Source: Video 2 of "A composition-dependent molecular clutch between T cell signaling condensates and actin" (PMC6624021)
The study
The authors rebuild part of T cell receptor signalling from purified proteins on supported lipid bilayers, and also film Jurkat T cells, to ask how clusters of the adaptor protein LAT interact with actin and whether their protein composition matters. Earlier work showed that phosphorylated LAT (pLAT) can phase separate into condensates with its binding partners.

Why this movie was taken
It is the actin-only condition, without myosin, of a set that also includes no actin and actin plus myosin. No cells are present. TIRF microscopy shows bilayer-attached pLAT-Alexa488 (green) and pre-polymerised rhodamine-labelled actin filaments (magenta), tethered to the bilayer by the ezrin actin-binding domain. Five panels, left to right, are labelled by the last partner in the mix: Sos1 (Grb2 and Sos1), pSLP-76 (plus pSLP-76), Nck (plus Nck), N-WASP (plus Nck and N-WASP), WASP (plus Nck and WASP). One frame every 15 s, from 0 to 900 s on the printed clock. Each panel is 32 µm wide; scale bar 5 µm.

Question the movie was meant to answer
How are pLAT and actin arranged over time in each mixture, does any pLAT structure move, and do the five panels differ?

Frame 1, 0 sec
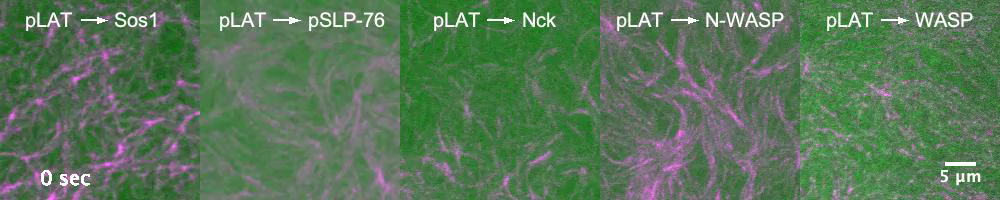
This is a minimal T cell signalling membrane. In T cells, LAT's phosphotyrosines bind the SH2 domain of Grb2, whose SH3 domains bind proline-rich motifs in Sos1; these many-to-many links crosslink pLAT into condensates. Phosphorylated SLP-76 and Nck extend the network, and Nck's SH3 domains recruit WASP or N-WASP, which can bind actin directly. In cells such clusters travel with actin flow. Here the filaments are already polymerised, held to the bilayer by the ezrin domain, and have no myosin to pull them. The five mixtures therefore ask whether composition alone changes how condensates form on, stick to or move with a passive actin network.

At 0 s pLAT is still essentially uncondensed: its signal spreads across the bilayer in every panel, with no clear micron-scale clusters, so most molecules are probably mobile and not yet crosslinked. The WASP membrane looks slightly grainy, but the close-up shows no distinct pLAT clusters. Actin is already a network, and it differs before any clustering: dense, bundled filaments in Sos1 and N-WASP, broad, hazy bundles in pSLP-76, sparse ones in Nck, and short, fine segments in WASP. These starting differences probably include preparation variability, so they cannot yet be credited to the adaptors.

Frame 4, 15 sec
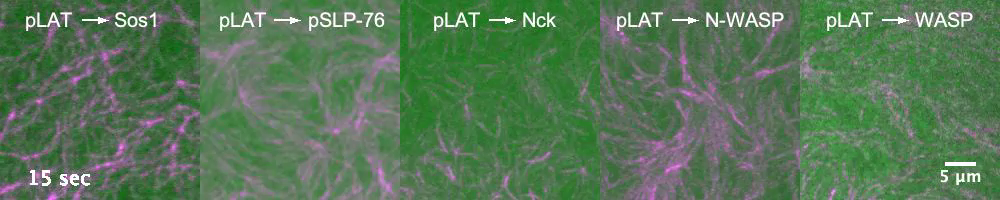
PLAT has not condensed in any mixture 15 s on: its signal is still continuous across the bilayer between the filaments, with no distinct clusters. Crosslinking by Grb2, Sos1 and the later partners has therefore not yet built assemblies large enough to resolve here, though smaller oligomers could already be present.

The actin, by contrast, is not rigid, and how far it moves differs between mixtures. In N-WASP, bundles shift and bend by up to roughly a micron while the overall network persists. WASP actin changes most, with few segments recognisable from the first frame. In pSLP-76, strands move only a few tenths of a micron and a brighter junction appears where several meet, while the Sos1 lattice keeps its layout. With no myosin, these movements are probably thermal bending and sliding of filaments whose ezrin tethers can diffuse in the fluid bilayer; some residual flow after mixing is also possible. The sharper strands in pSLP-76 and much of the change in the blurred WASP actin may reflect filaments moving within the shallow TIRF field or a focus change, so they do not establish new bundling or actin loss.

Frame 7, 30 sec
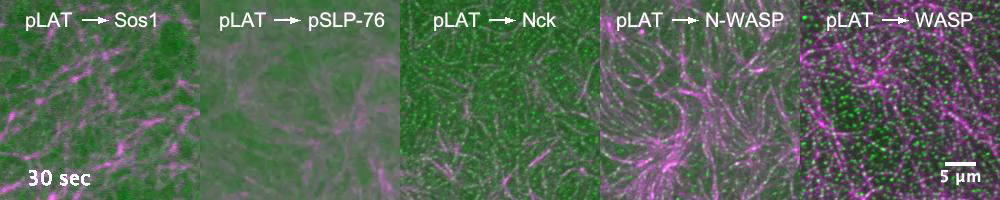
PLAT has condensed within a single 15 s interval, but so far only in the three mixtures containing Nck. Fine submicron puncta now dot the Nck, N-WASP and WASP membranes, and the abrupt, widespread onset suggests many nucleation sites forming at once, probably just after the soluble partners were added. The diffuse signal between puncta falls only modestly in Nck and N-WASP, so much pLAT is still dispersed there. It roughly halves in WASP, as expected if mobile pLAT is drawn into clusters, but the total WASP signal drops as well, so focus or display contributes. Nck's three SH3 domains could speed assembly, but mixing time may differ: in the same study's movie with myosin, Nck and N-WASP mixtures condense no earlier than Sos1 and pSLP-76.

Position also differs. Many N-WASP clusters line up along filaments like beads, fitting N-WASP's ability to bind actin, though some lie between filaments. Many WASP clusters sit in actin-free gaps as well as on filaments. Nck puncta are scattered, some overlapping filaments. WASP filaments are sharper and in a largely new pattern, but their total signal is unchanged, so this shows rearrangement or focus rather than actin recruitment.

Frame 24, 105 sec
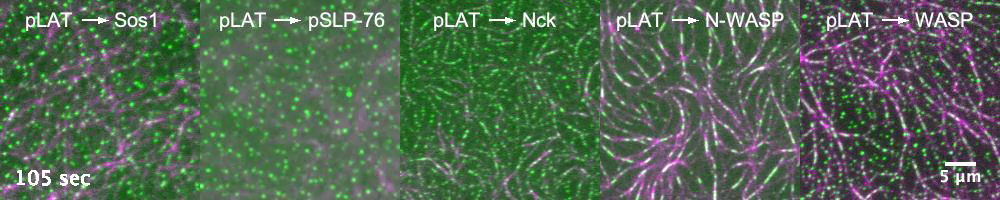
PLAT has now condensed in all five mixtures. Sos1 puncta first appear at 45 s and pSLP-76 puncta at 60 s, and both brighten by 105 s. Grb2-Sos1 crosslinking is therefore enough to condense pLAT. The delay of 15 to 30 s behind the Nck mixtures is small enough to come from mixing, so it does not show that Nck speeds assembly. pSLP-76 clusters lie almost at random relative to the filaments. Sos1 clusters are also scattered, but about 60% sit over strands that occupied some 44% of the area before clustering, so they have a weak preference for actin-rich membrane. pSLP-76 actin fades to haze while its puncta stay sharp, so filaments may have lifted off the bilayer, though focus could contribute.

In N-WASP, the beads on filaments brighten and lengthen into streaks, most within the first 45 s, as bundles sharpen. Condensates are probably gathering pLAT, merging with neighbours and spreading along actin, held by many weak N-WASP–filament contacts that may also draw filaments together. Nck puncta increasingly trace filaments too, perhaps through basic regions of Nck itself. WASP clusters also decorate filaments, but many persist in the gaps. No panel shows sustained directional transport, as expected without myosin.

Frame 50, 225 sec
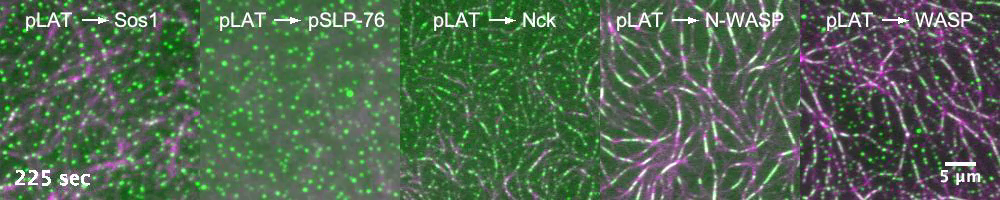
The condensates have moved from formation to slow maturation, and each mixture keeps its own relation to actin. In N-WASP, pLAT streaks stay on filaments and merge, falling by about a fifth in number while growing longer, as neighbouring bundles join into fewer, thicker ones with wider gaps. Multivalent condensates probably act as glue, zippering together filaments that drift into contact, with no motor needed. Nck condensates now trace filaments more clearly, despite plentiful diffuse pLAT.

In WASP, the beaded filaments hold their layout, while puncta in the large actin-free gap thin out slightly and one loose patch becomes a brighter, rounder cluster. This fits merging or exchange of pLAT through the bilayer, with some puncta perhaps caught by filaments. Sos1 and pSLP-76 puncta remain rounded and scattered, with only the weak Sos1 preference for actin-rich membrane.

pSLP-76 strands fade and return within 15 to 30 s, in much the same places, while the puncta keep brightening. The filaments were therefore not lost; their height above the bilayer, or a focus change affecting them more than the puncta, probably varies. No panel shows sustained directional transport; the local shifts fit passive rearrangement.

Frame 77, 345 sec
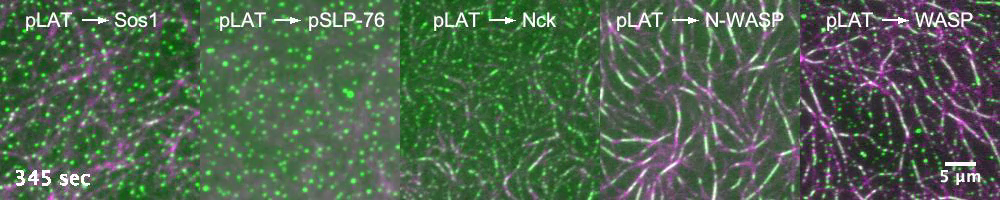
The condensates keep maturing slowly: composition still sets where pLAT sits, and passive encounters cause local remodelling. In pSLP-76, most clusters jiggle around nearly fixed positions, so they are probably large, multiply anchored assemblies that diffuse slowely even though single pLAT molecules move freely in the bilayer. Neighbours that meet have different fates. Two puncta in contact by about 240 s become one brighter, round cluster by 300 s, which is fusion within a minute, while another pair closes its gap by about 300 s and stays lobed at 345 s. The material can therefore flow, but slow rounding, or contact without merging, shows that crosslinks resist it.

In N-WASP, pLAT remains in streaks along bundles whose layout is largely kept, yet the streaks go on merging and lengthening, to about 3.6 µm on average, and the total length of visible actin strands falls further, so zippering continues. Nck and WASP clusters still decorate filaments. Many WASP puncta persist in the gap, where two that were 1.5 µm apart drift together and touch at 345 s. Sos1 clusters stay scattered. pSLP-76 actin again comes and goes without a matching change in the puncta. No panel shows sustained directional transport.

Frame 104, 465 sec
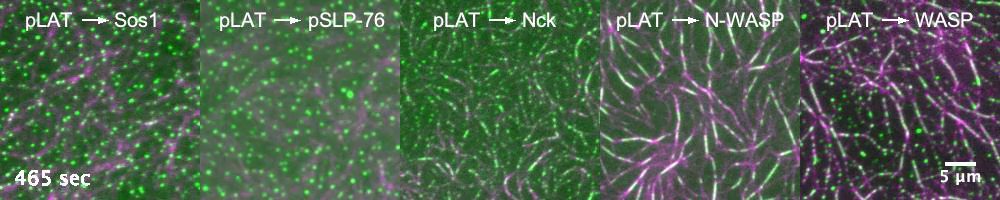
The system is now slow: over these two minutes each mixture keeps its pLAT-actin relation, and no cluster is carried along. Without myosin the filaments give the condensates no net pull, and only local encounters remodel them.

Contacts do not always lead to fusion. The touching pair in the WASP gap stays lobed throughout, as does the pSLP-76 pair, while a large pSLP-76 cluster and a smaller neighbour that were in contact at 345 s are separate again by about 405 s. Merging is therefore probably limited by how fast the crosslinked network rearranges, not only by meeting. On WASP filaments, a bright condensate stays at the end of one bundle with a small side lobe, and where two filaments meet nearby, a faint bead becomes a larger cluster by about 405 s and remains, with filament contacts probably holding it in place.

A broad haze of actin appears around two WASP bundles between 345 and 405 s while the actin-free gap stays dark. pLAT does not gather there, so the haze is probably filaments hanging above the bilayer.

N-WASP streaks keep their layout and lengthen slightly, Nck clusters still trace filaments, and Sos1 and pSLP-76 puncta stay scattered.

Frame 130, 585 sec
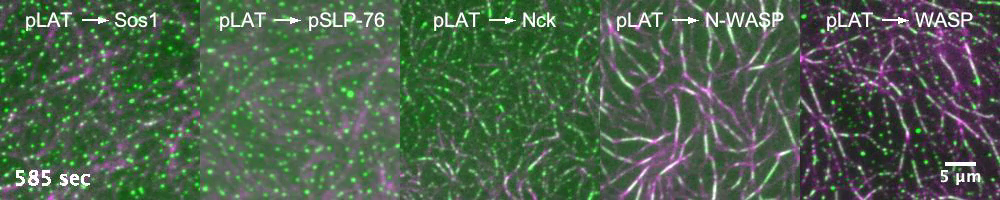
The condensates still remodel locally, although no mixture changes its relation to actin and no condensate is carried along. In the WASP gap, the lobed pair that had been touching for about 150 s pulls itself into one round cluster at about 495 to 510 s. Off actin, this material therefore flows like a very viscous fluid, as in related nephrin–Nck–N-WASP clusters, which coalesce over minutes [PMC4238058].

That makes the WASP filaments informative. pLAT on them remains as short rods separated by barer stretches instead of rounding up. A stiff, gel-like interior is a weaker explanation now that a neighbour has rounded, so the rods are probably held stretched by many WASP–actin contacts that outweigh the tension at the cluster edge.

In N-WASP, streaks on largely the same bundles join end to end: separate segments fall by about 15%, and the longest tenth now exceed about 4.5 µm, so pLAT is becoming a more continuous coat. Nck clusters still trace filaments. Sos1 and pSLP-76 puncta stay scattered, moving only slightly about their positions. The WASP actin haze persists. The clearer pSLP-76 strands at 585 s follow the earlier layout, so they are not evidence of new actin recruitment.

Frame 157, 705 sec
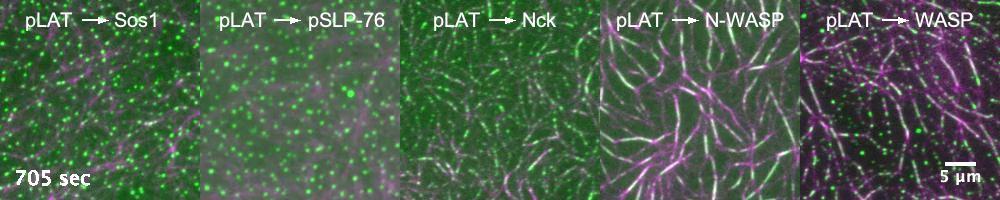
The system reaches a near standstill: over these two minutes no mixture changes its pLAT-actin arrangement, N-WASP streaks no longer become fewer or longer, and no condensate shows sustained directional movement. In WASP, short pLAT rods keep their places on individual filaments. The bright condensate at the bundle's end stays attached but loses its side lobe by about 645 s, as if surface tension slowly draws material into the part held by the filament.

The membrane between clusters adds something. Diffuse pLAT persists in Sos1, pSLP-76, Nck and N-WASP while their clusters show no clear further growth, so condensed and dispersed pLAT are probably close to balance, with molecules perhaps still exchanging between them. The darker gaps in WASP suggest that less pLAT stays dispersed there, possibly because more crosslinks stabilise the condensates, although display scaling could differ between panels and slow photobleaching could hide growth.

Some Sos1 strands seem to shift or change brightness without reorganising the scattered puncta, as expected if the two are weakly coupled. pSLP-76 strands and puncta sharpen together from about 630 to 675 s and soften together by 705 s, so focus explains this change.

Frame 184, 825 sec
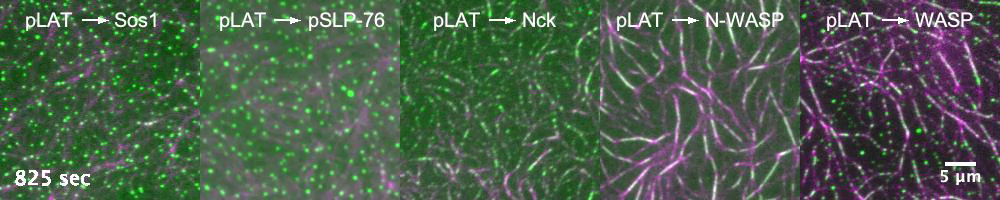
The system holds its standstill: over these two minutes no mixture changes its pLAT-actin arrangement, and no condensate is carried along. In WASP, the pLAT rods keep their places and lengths on filaments, and the actin knot at the end of one long bundle stays poor in pLAT although a pLAT-rich stretch lies just beside it. Condensates are therefore not spreading to cover all available actin, probably because little free pLAT remains to feed them or their existing contacts hold them in place.

Immobility alone does not show pinning to actin: rounded WASP clusters off visible filaments, and Sos1 and pSLP-76 puncta with little or no preference for actin, also wander only a few tenths of a micron. Large size and many bilayer anchors could explain that alone. The better evidence for actin binding is alignment and elongation along filaments, still strongest in N-WASP, clear in WASP and partial in Nck. The pSLP-76 strands and puncta again vary together, fitting focus.

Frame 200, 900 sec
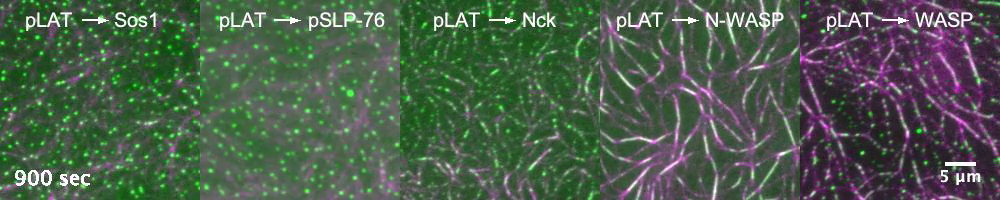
The system ends near the standstill of the last few minutes: over the last 75 s no mixture changes its pLAT-actin arrangement, and no condensate is carried along. In WASP, the pLAT-rich tip of one bundle, the rods on its neighbours and the round off-filament cluster all keep their places. pSLP-76 blurs and sharpens again, with no lasting change.

Over 15 minutes, composition set how condensates relate to actin. Sos1 and pSLP-76 clusters stay rounded and scattered, Nck clusters partly trace filaments, WASP clusters sit on filaments and in gaps, and N-WASP condensates merged into long streaks along bundles, mostly by about 585 s. Sos1 began with dense actin, yet its puncta show only a weak preference for the strands and almost none stretch along them, so filament density alone cannot explain the N-WASP streaks; multivalent actin binding through N-WASP, probably helped by Nck, is likelier. Most tracked clusters ended within a few tenths of a micron of where they started, so binding alone gave only local rearrangement. Whether these contacts can transmit force needs a moving network, which the myosin condition would test.

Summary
On this cell-free membrane, SH2 and SH3 domain contacts crosslink mobile pLAT into condensates, and the mixture sets how these relate to a motor-free actin network. At 0 to 15 s, pLAT was uncondensed in every mixture. By 30 s, clusters had appeared in Nck, N-WASP and WASP; Sos1 followed at 45 s and pSLP-76 at 60 s. This order may only reflect mixing, because in the study's movie with myosin Nck and N-WASP condense no earlier than Sos1 and pSLP-76.

By 105 s, N-WASP condensates had spread into streaks along filaments. The streaks then merged and lengthened until about 585 s as bundles joined into fewer, thicker ones, probably glued by many weak contacts. WASP condensates sat on filaments as beads and rods and also in actin-free gaps. Nck clusters increasingly traced filaments, while Sos1 and pSLP-76 puncta stayed scattered, Sos1 with a weak preference for actin-rich membrane. A few touching puncta fused or stayed lobed. From about 585 to 900 s the arrangements barely changed, probably because nearby fusion partners were used up and no myosin supplied force. pSLP-76 actin came and went in much the same places, through focus or filament height.

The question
The movie answers the arrangement question clearly. pLAT starts uniform (0 s), then by 105 s forms scattered puncta in Sos1 and pSLP-76, partial filament tracing in Nck, streaks on bundles in N-WASP, and mixed on- and off-filament clusters in WASP. These differences persist at 345, 705 and 900 s. On movement, pLAT clusters jiggle, meet neighbours and shift with early bundle rearrangement, but most end within a few tenths of a micron of where they began, and none shows sustained directional transport. Whether the differences come from composition alone is answered only partly: each mixture appears once here and starting actin differs, though N-WASP streaks and mixed WASP clusters recur in another movie of the study before its network contracts. Whether actin binding transmits force is not answered, because nothing pulls the network.

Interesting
1. N-WASP streaks and bundles coarsen without a motor: separate pLAT segments fall from about 128 at 105 s to 73 at 585 s, then level off near 70, while total visible actin-strand length falls by roughly a fifth from 105 to 900 s. Condensates may therefore crosslink filaments. Confidence is moderate, since ezrin tethers or depletion could also bundle actin. Test: compare with the no-pLAT mixture, or with N-WASP lacking its actin-binding regions, and measure bundle thickness.

2. Touching puncta have different fates. A WASP pair off actin touches at 345 s and is round by about 500 s; one pSLP-76 pair fuses within a minute (about 240 to 300 s), another stays lobed from about 300 to 900 s, and a third touches and parts. This suggests a viscous fluid near arrest, and that WASP rods stay long because actin holds them. Confidence is moderate for the fusions, low for the mechanism: few pairs, near the resolution limit. Test: photobleach half a cluster, and time many fusions on and off actin.

3. WASP supports both rods on filaments and round clusters in gaps, whereas N-WASP pLAT clusters are nearly all on actin. N-WASP may bind filament sides more strongly, perhaps through its basic region; its extra WH2 motif is a weaker candidate because WH2 motifs mainly bind actin monomers [PMC5095904]. Confidence is low, because the actin networks differ. Test: swap these regions between the proteins at matched actin density.

